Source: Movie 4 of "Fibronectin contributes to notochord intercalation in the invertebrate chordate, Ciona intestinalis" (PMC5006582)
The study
The authors clone the Ciona Fn gene, map the DNA that drives its expression, and use RNAi and CRISPR-Cas9 to test what Fn does in the notochord lineage.

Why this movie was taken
It is one of several live recordings of Fn-targeted embryos. The embryo was electroporated with a guide RNA against Fn (U6>FNgRNA6), Cas9 driven by the Brachyury promoter so that it acts in the notochord lineage, and Brac>GFP. Green is GFP in notochord-lineage cells, taken up here on both sides of the embryo; red is the membrane dye FM4-64. Single main view, with a small overview of the same field at upper right; no control is shown. The caption calls it an optical section, though a general note describes the movies as confocal projections. One frame every 10 min; the printed clock runs from 0 to 3 h 30 min. Scale bar 50 µm.

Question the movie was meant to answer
How do the labelled notochord-lineage cells behave, and how are they arranged over time, when Fn is targeted in them?

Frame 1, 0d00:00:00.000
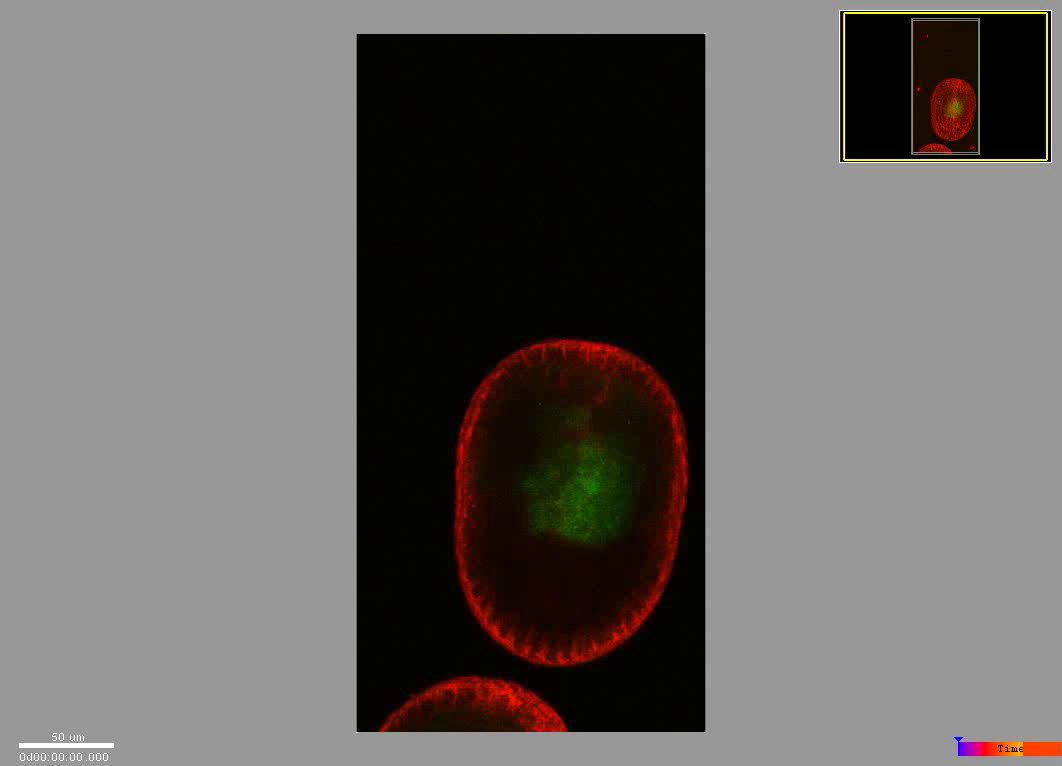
The embryo is a *Ciona* chordate embryo building its notochord, the rod that stiffens and lengthens the tail. In normal development, just 40 postmitotic notochord cells, 32 A-lineage and 8 B-lineage at the tail tip (PMC11728170), crawl between one another with a mediolateral bias, trading side neighbours rather than simply marching to the midline (PMC4892338). A broad plate becomes a single-file column, whose cells then lengthen along the axis. This needs polarized protrusions, traction on neighbours, and a surrounding matrix that marks the notochord's edge. Fibronectin, a secreted integrin ligand, could supply adhesion or boundary cues. Brachyury-driven Cas9 should mutate Fn only in this lineage, but mosaically and with a delay, since existing mRNA and protein may persist. Matrix from other tissues could also remain.

The embryo now looks like a neurula or very early tailbud: a compact oval about 170 µm long, with no distinct tail. FM4-64 outlines its continuous epidermis, while deeper membranes are faint, probably because dye penetrates poorly. The notochord cells have activated the Brachyury promoter, but GFP is still dim and forms a broad, blocky central mass rather than a column. They have therefore probably not finished intercalating. Such a plate is expected at this age, so it is not yet evidence of an Fn defect.

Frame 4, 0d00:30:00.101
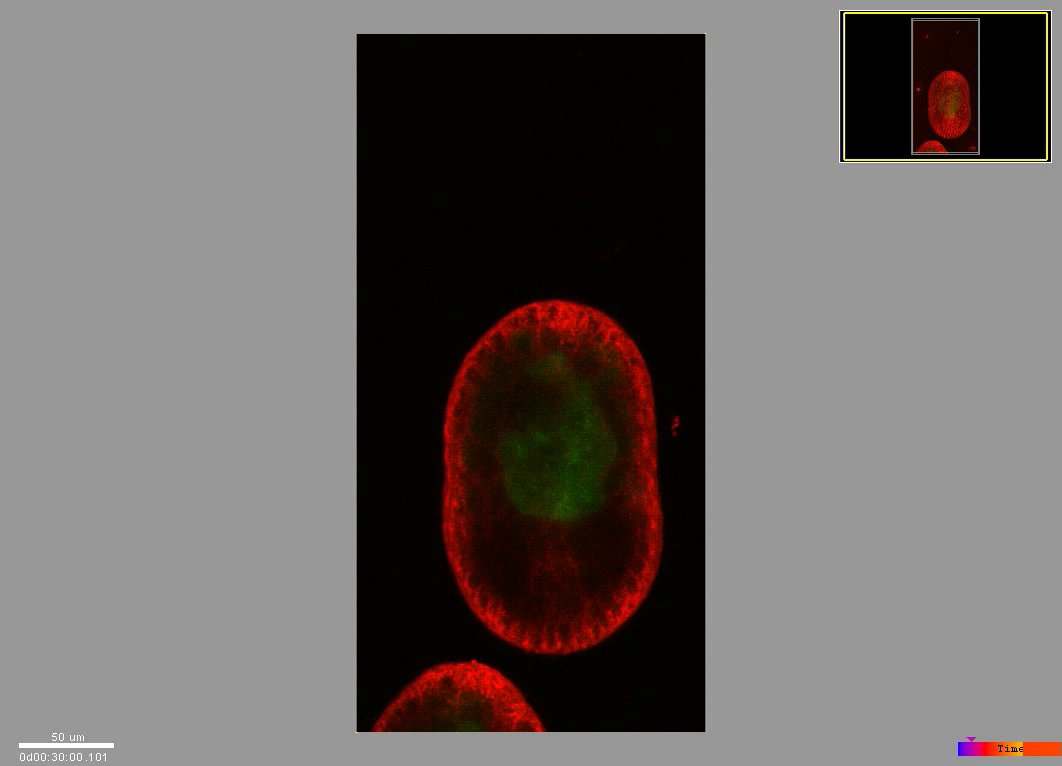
The embryo is starting to lengthen along its head-tail axis, while its notochord cells still form a broad plate. Its body extends from about 170 to 185 µm and narrows slightly, with a shallow waist on both flanks that probably marks the future trunk-tail boundary. The GFP-labelled mass ends bluntly near this waist and reaches toward the more tapered end, so that end is probably the tail.

The notochord mass has lengthened somewhat toward the presumed tail but remains about 60 µm wide, and its outline is now sharper and rounded. Intercalation may be beginning, though single cells cannot be followed, and neural and epidermal movements could also drive the body's lengthening. The fainter patch nearer the presumed tail tip may be B-lineage notochord. GFP looks dimmer, but a shift in optical plane or bleaching could explain this without lower Brachyury promoter activity. The cells remain cohesive, so no Fn-specific defect can yet be identified.

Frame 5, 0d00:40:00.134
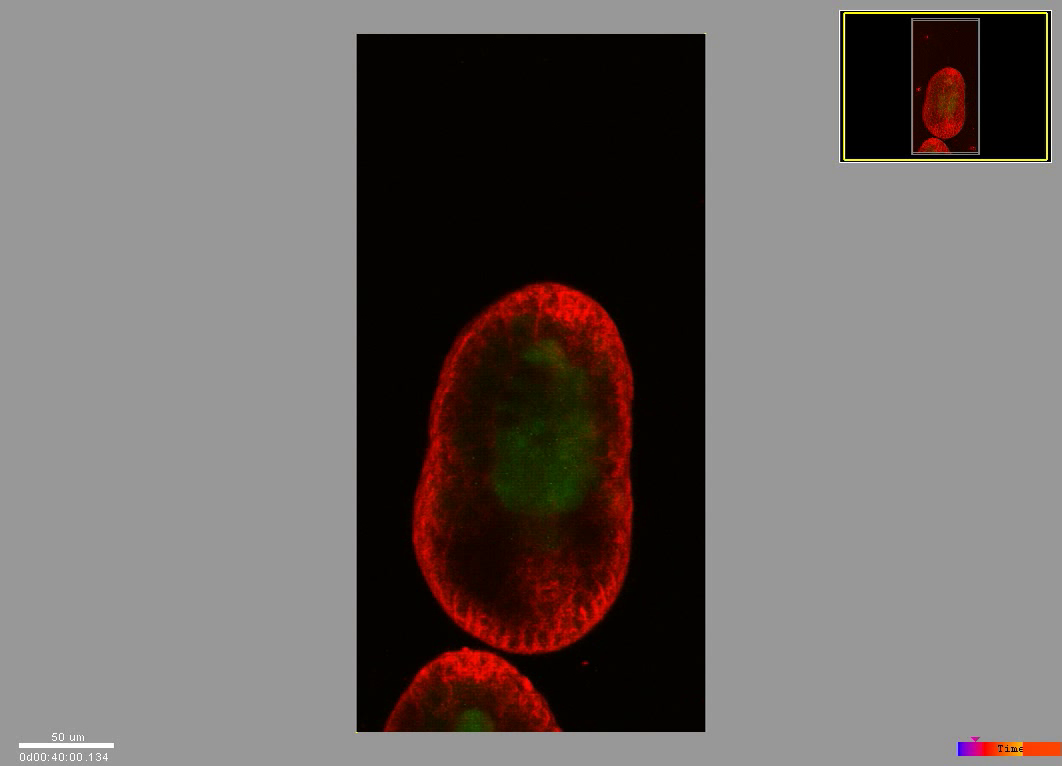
The notochord cells appear to be converging toward the midline: their GFP-labelled mass narrows from about 60 to 53 µm and lengthens slightly, from about 86 to 92 µm, while staying one cohesive block several cells wide. Early mediolateral intercalation could do this, with cells wedging between neighbours and trading width for length. However, single cells are unresolved, and the embryo has tilted while deeper trunk membranes have come into view, so a changed optical plane could account for part of the narrowing.

The whole body also gains length, from about 185 to 193 µm, and the waist deepens on one flank, separating a rounder trunk from a slightly narrower presumed tail. Epidermis and neural tissue probably contribute too. The brighter patch near the tail tip persists, supporting a real group of labelled cells, perhaps B-lineage notochord. Any loss of Fn has not visibly blocked this early shaping, though residual protein could be masking it.

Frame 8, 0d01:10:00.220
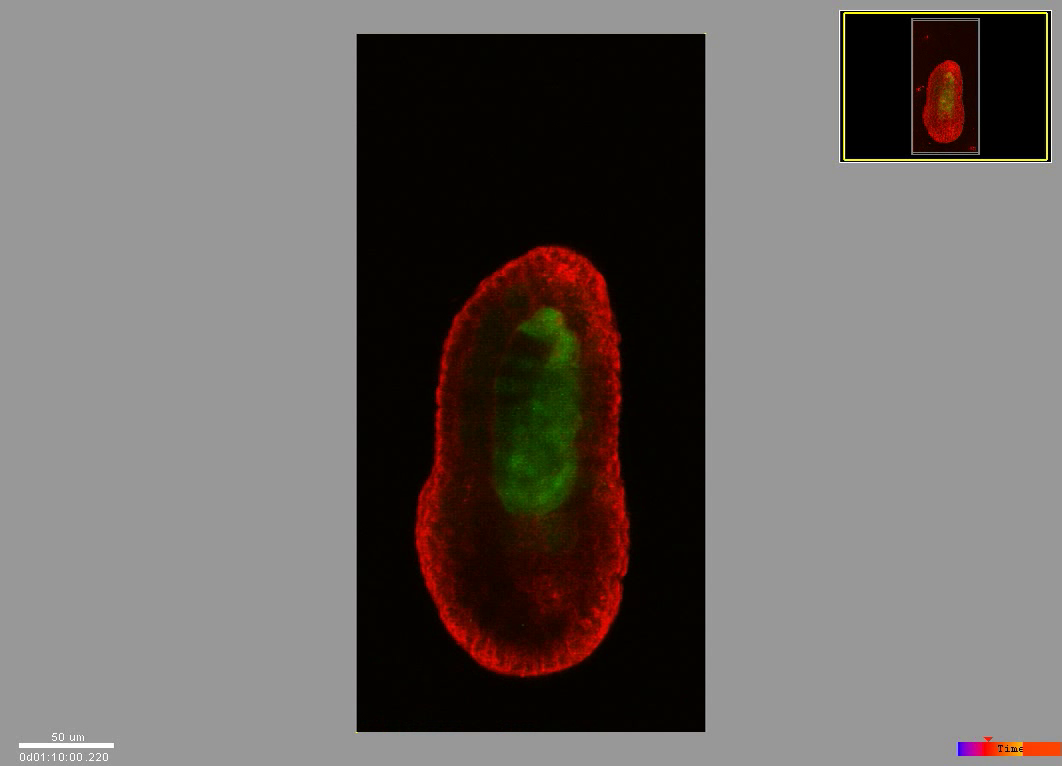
The notochord cells keep converging and extending: their GFP-labelled array narrows from about 53 to 45 µm and lengthens from about 93 to 110 µm, mostly toward the tail. The change continues across half an hour as the tail becomes clearly narrower than the trunk, so real intercalation is now more likely than tilt. The body reaches about 227 µm, with epidermis and other tail tissues probably contributing.

GFP brightens, consistent with reporter protein accumulating from the Brachyury promoter, so the earlier dimming was not a lasting loss of expression. The faint labelled link that already tied the tail-tip patch to the main array along one flank has brightened, so these cells look continuous with the array rather than newly attached. Opposite it, dim and dark transverse bands, faintly present half an hour ago, lie inside a faint FM4-64 boundary; these are probably mediolaterally elongated notochord cells with little or no GFP, suggesting mosaic inheritance rather than a gap. The array remains cohesive but several cells wide, without a single-file column. Without a control, this cannot distinguish incomplete normal intercalation from an Fn-related delay.

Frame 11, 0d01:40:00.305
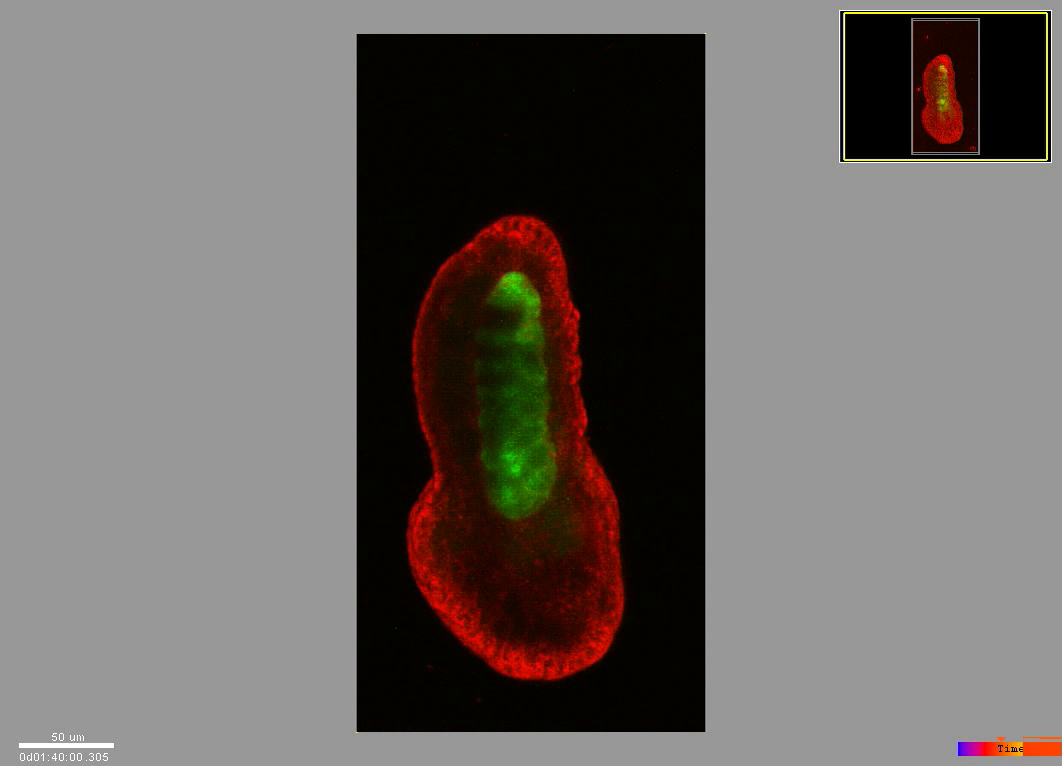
The notochord cells continue to intercalate, lengthening their array from about 110 to 131 µm and narrowing it from 45 to 37 µm. The front end stays near the trunk-tail waist while the rear moves tailward, so this axial growth goes mainly into the tail, which slims as the body reaches about 245 µm.

In the rear half, the alternating bright and dim transverse bands are clearer and reach further across the array. These are probably mediolaterally stretched cells with different GFP doses, stacking toward single file. The dark band just ahead of the bright tip keeps its place, so local order there looks stable. The front remains a blunt, patchy cluster, possibly still several cells wide. GFP keeps accumulating.

The tail now angles against the trunk, and the epidermis on its concave flank becomes bumpy, perhaps compressed by bending. Convergence is clearly proceeding despite Fn targeting; whether it is slowed, or Fn is fully lost, cannot be judged here.

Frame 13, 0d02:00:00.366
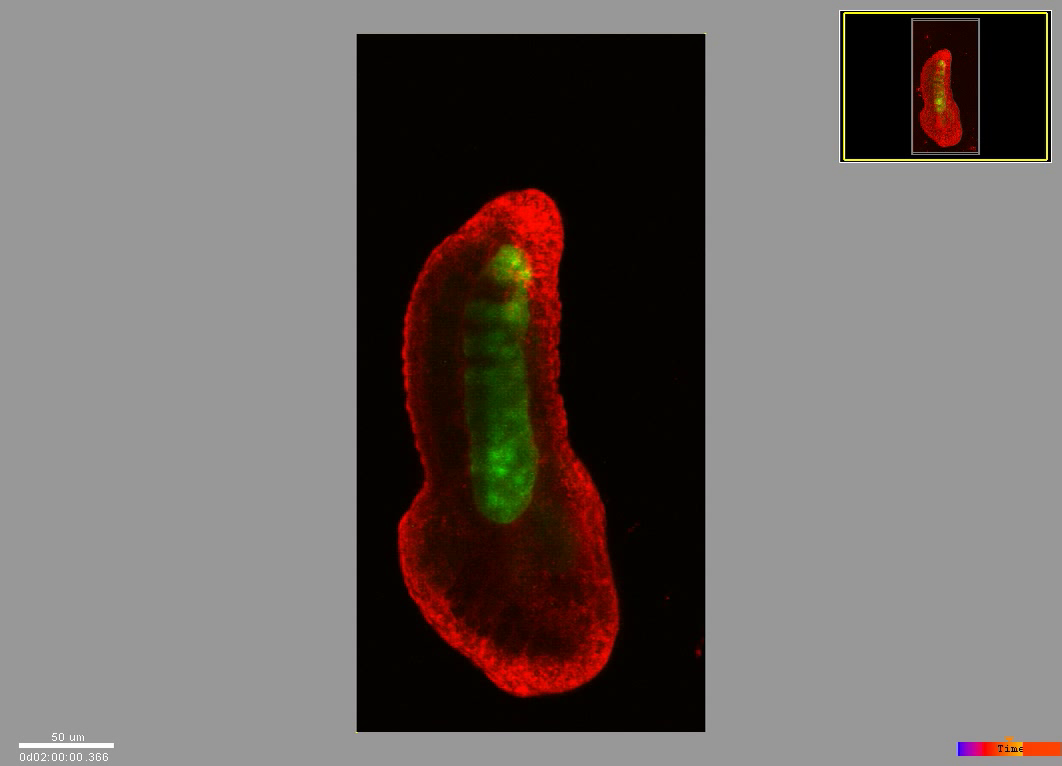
The notochord cells are still trading width for length: their array grows from about 131 to 148 µm and narrows from about 37 to 33 µm. Its projected area barely changes, which fits rearrangement of a fixed cell set better than growth. The front holds near the waist while the rear pushes tailward, and the body reaches about 268 µm.

In the rear half, dim and bright bands still alternate, but they are clearest on the convex side and fade or fall out of step before reaching the concave flank. Many of the banded cells therefore may not yet span the whole width, and the rear is probably still intercalating. The front stays a thicker, mottled cluster with an oblique internal boundary, probably cells still wedged side by side. The tip patch now sits beyond a wider dark interval but remains joined along one flank; poorly labelled cells could fill that interval.

The tail-tip epidermis now appears face-on and overlaps the tip GFP, suggesting the tail is twisting or curving out of plane. The concave flank's coarse bumps have smoothed into a fine cellular scalloping although the bend persists, which weakens my compression idea. Fn targeting has not stopped convergence so far.

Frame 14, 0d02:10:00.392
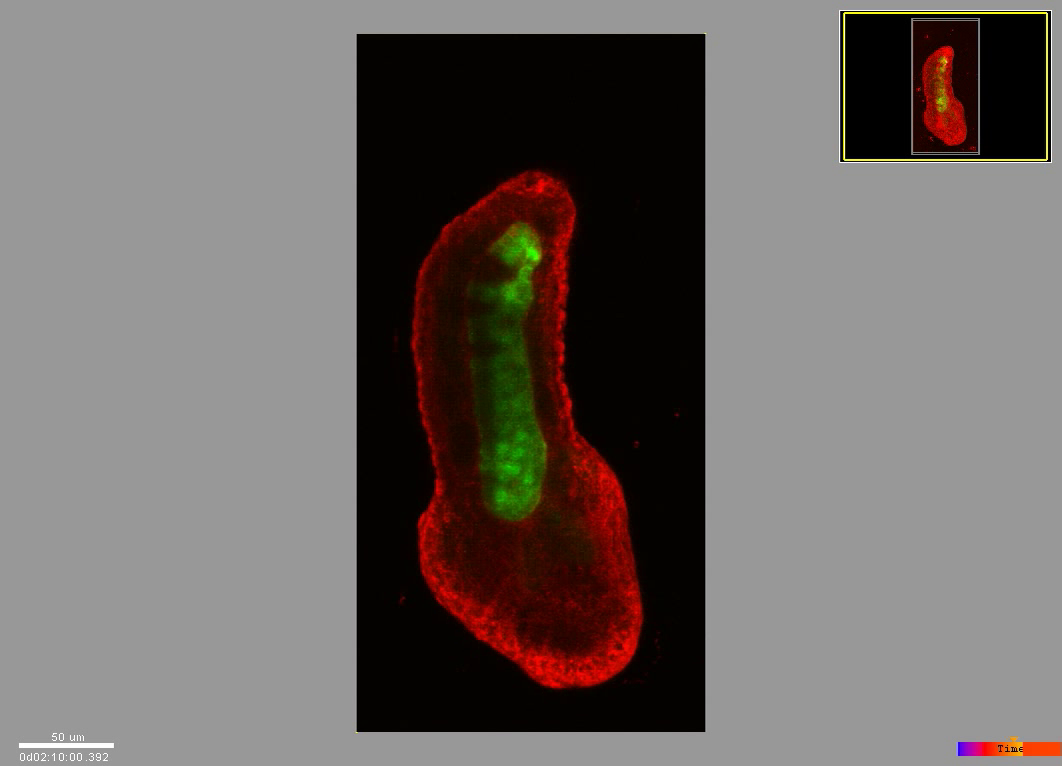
The notochord cells keep extending the tail, but unevenly along their length. The array lengthens from about 148 to 158 µm as its middle slims from about 32 to 29 µm, while the front stays near 35 µm wide by the waist. Intercalation therefore seems less complete in front. Small GFP-bright spots now stand out there, some roughly side by side; if they are nuclei, where untagged GFP can concentrate, cells are still stacked at least two abreast.

Behind this cluster, a dim strip inside the convex-side boundary runs along the brighter core, at about half its brightness. Weakly labelled cells may thus lie beside labelled ones, as expected while the column is still two cells wide, although axial rotation could look similar.

The tail-tip epidermis is now cut edge-on, clearing the tip GFP, so some apparent gain there may come from a changed plane. A narrow labelled neck along the concave flank joins the tip group to the array, leaving a dark notch opposite. The notch probably holds poorly labelled cells, but a local break in alignment is possible; neither can yet be tied to Fn loss.

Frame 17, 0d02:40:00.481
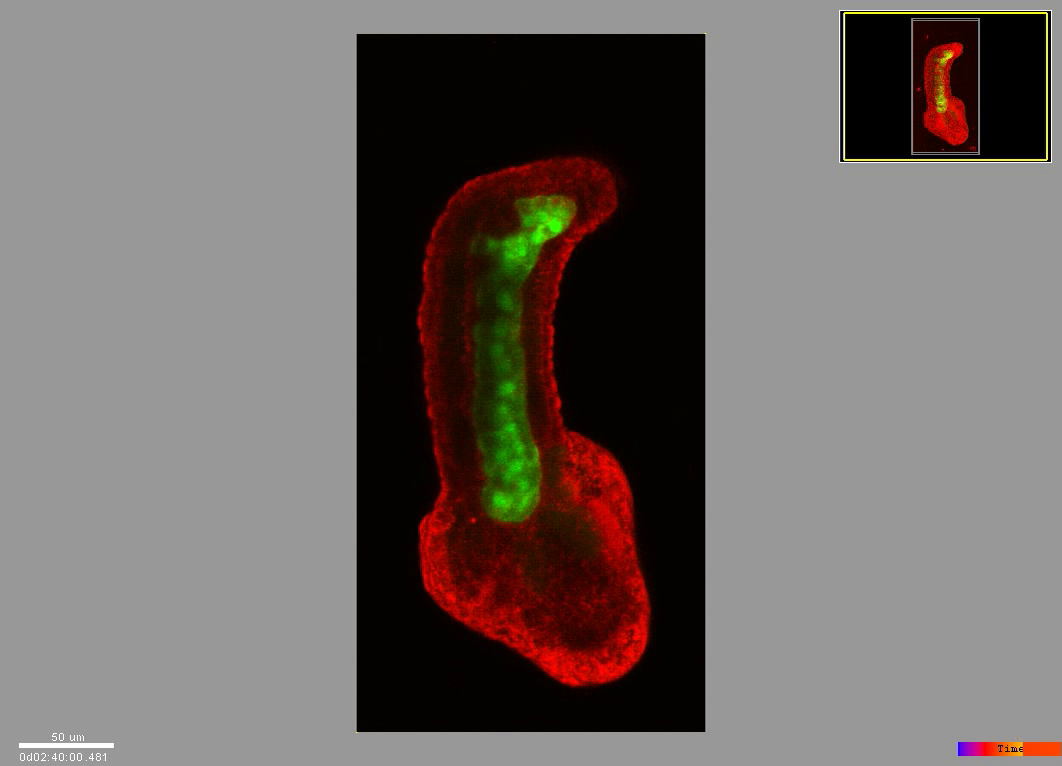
The notochord cells are lining up along much of the tail. Behind the front cluster, GFP-bright spots now form one row near the middle of the array, mostly 10 to 12 µm apart. If these are nuclei, the cells may be approaching single file. The row alone cannot prove it, because *Ciona* notochord nuclei also lie medially while cells are still intercalating (PMC4892338), and the dim convex-side strip persists at about half the brightness of the rest. A second, weakly labelled row of cells could still lie there. The array grows from about 158 to 180 µm along its curve, while its middle narrows from roughly 29 to 26 µm. The front by the waist slims to about 30 µm but still has side-by-side spots, so it lags; in the related ascidian *Ascidiella* the most anterior cells finish first (PMC8718802).

The tail tip meanwhile curls steadily toward the concave flank, carrying the tip group with it. The labelled link to that group thickens, showing continuity, yet the tip cells sit obliquely, offset from the main column across a dark notch on the convex flank. Normal *Ciona* tails also bend, partly through notochord actomyosin, but there the bend is greatest toward the front (PMC7661463), whereas here it sharpens near the tip. The offset could reflect bending, unlabelled cells or local misalignment, and without a control none can be assigned to Fn loss.

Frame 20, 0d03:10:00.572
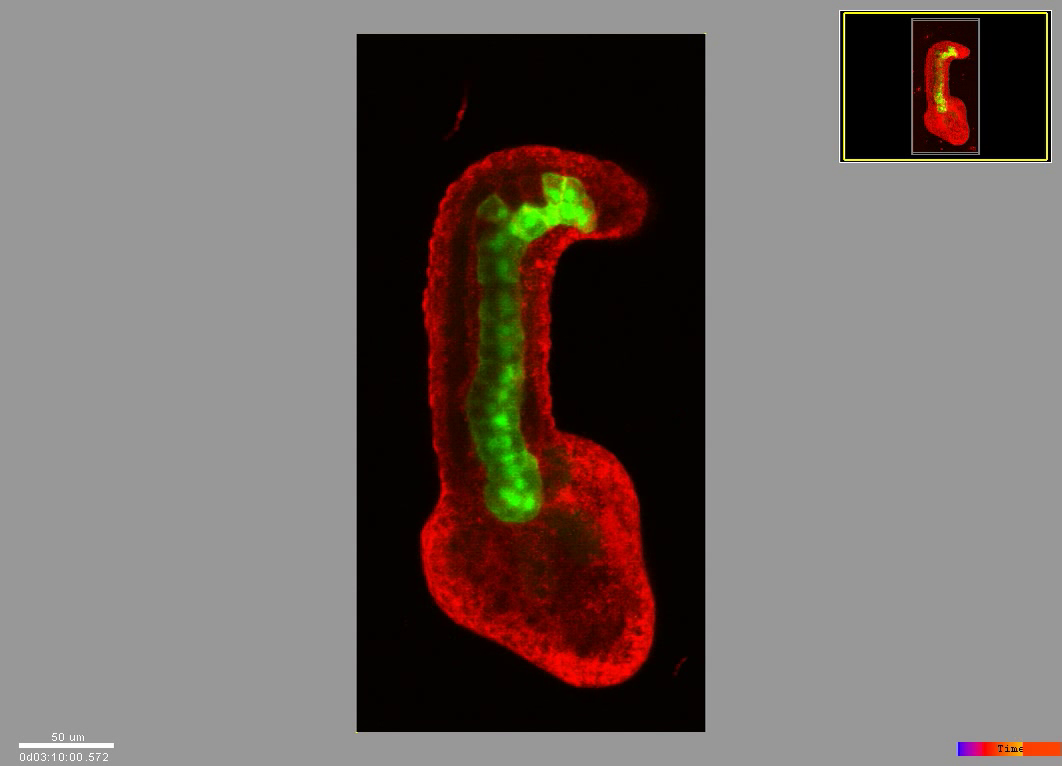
The notochord cells keep lengthening the column, which gains about 20 µm between waist and tail bend in half an hour while its rear half narrows by about 2 µm. Transverse edges now notch the rear half, giving it the look of a stack of coins. Its notched segments are roughly 15 to 20 µm long, however, and 40 cells sharing the roughly 195 µm array would average only about 5 µm each, so a segment probably holds more than one cell. The bright spots, probably nuclei, sit toward the concave side of a dim convex-side strip that continues along the rear. Full single file is therefore not established, and nearer the trunk, where the spots zigzag, cells may be paired or wedge-shaped.

The tail tip bends steadily to nearly a right angle with the column. At the bend, the dark notch now clearly lies between a weakly labelled, angular cell capping the convex side and a bright group diverging toward the concave flank. FM4-64 faintly outlines rounded, unlabelled cells in the notch, so it is not an empty space; they could be unlabelled notochord or a neighbouring tissue. Cell borders within the bright group show polygonal cells packed side by side, not stacked. This favours real local disorder or late intercalation, though bending could contribute. Fn loss could play a part, but the more regular column argues against a uniform failure.

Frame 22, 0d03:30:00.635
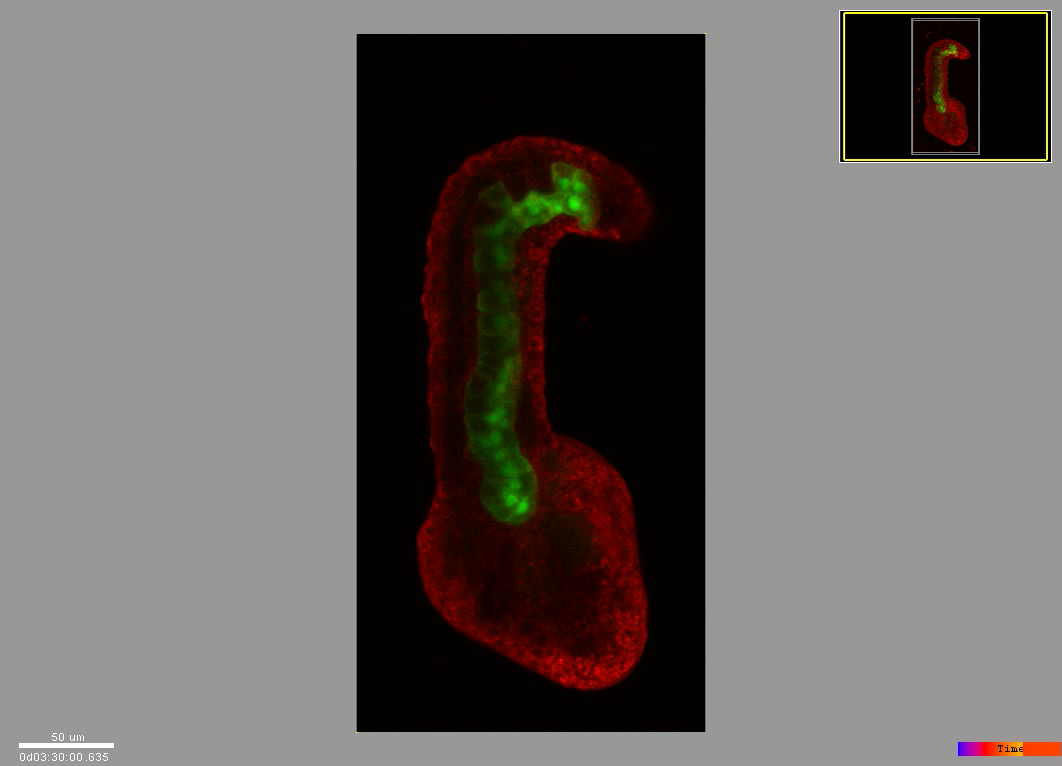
The notochord cells have slowed their reshaping but still extend a little. The main column gains roughly 6 µm in 20 minutes, about half the earlier pace, with almost no narrowing, and carries the bend and tail tip outward. This fits most rearrangement being complete along the middle of the tail, with late intercalation or early cell lengthening adding the rest.

The irregular regions do not resolve. At the bend, the dark notch still separates the weakly labelled angular cell from the bright group. That group's neck has drawn out, with spots roughly in line, but its far end remains a side-by-side cluster. Near the trunk, dim box-like compartments still flank the zigzag spots, favouring paired or wedged cells over a clean stack, and the column here bows a few micrometres further toward the convex side. A dark transverse band in the rear column could be a poorly labelled cell or a plane change.

GFP drops by about 40 to 50% in all regions within one 10-minute step, and FM4-64 fades mainly in the next. So abrupt and widespread a GFP loss suggests an imaging or focal change rather than promoter shutdown, since existing reporter would persist. Fn targeting here leaves convergence largely intact with persistent local misalignment; incomplete Fn loss could explain that mixture, but without a control or genotype, cause remains unproven.

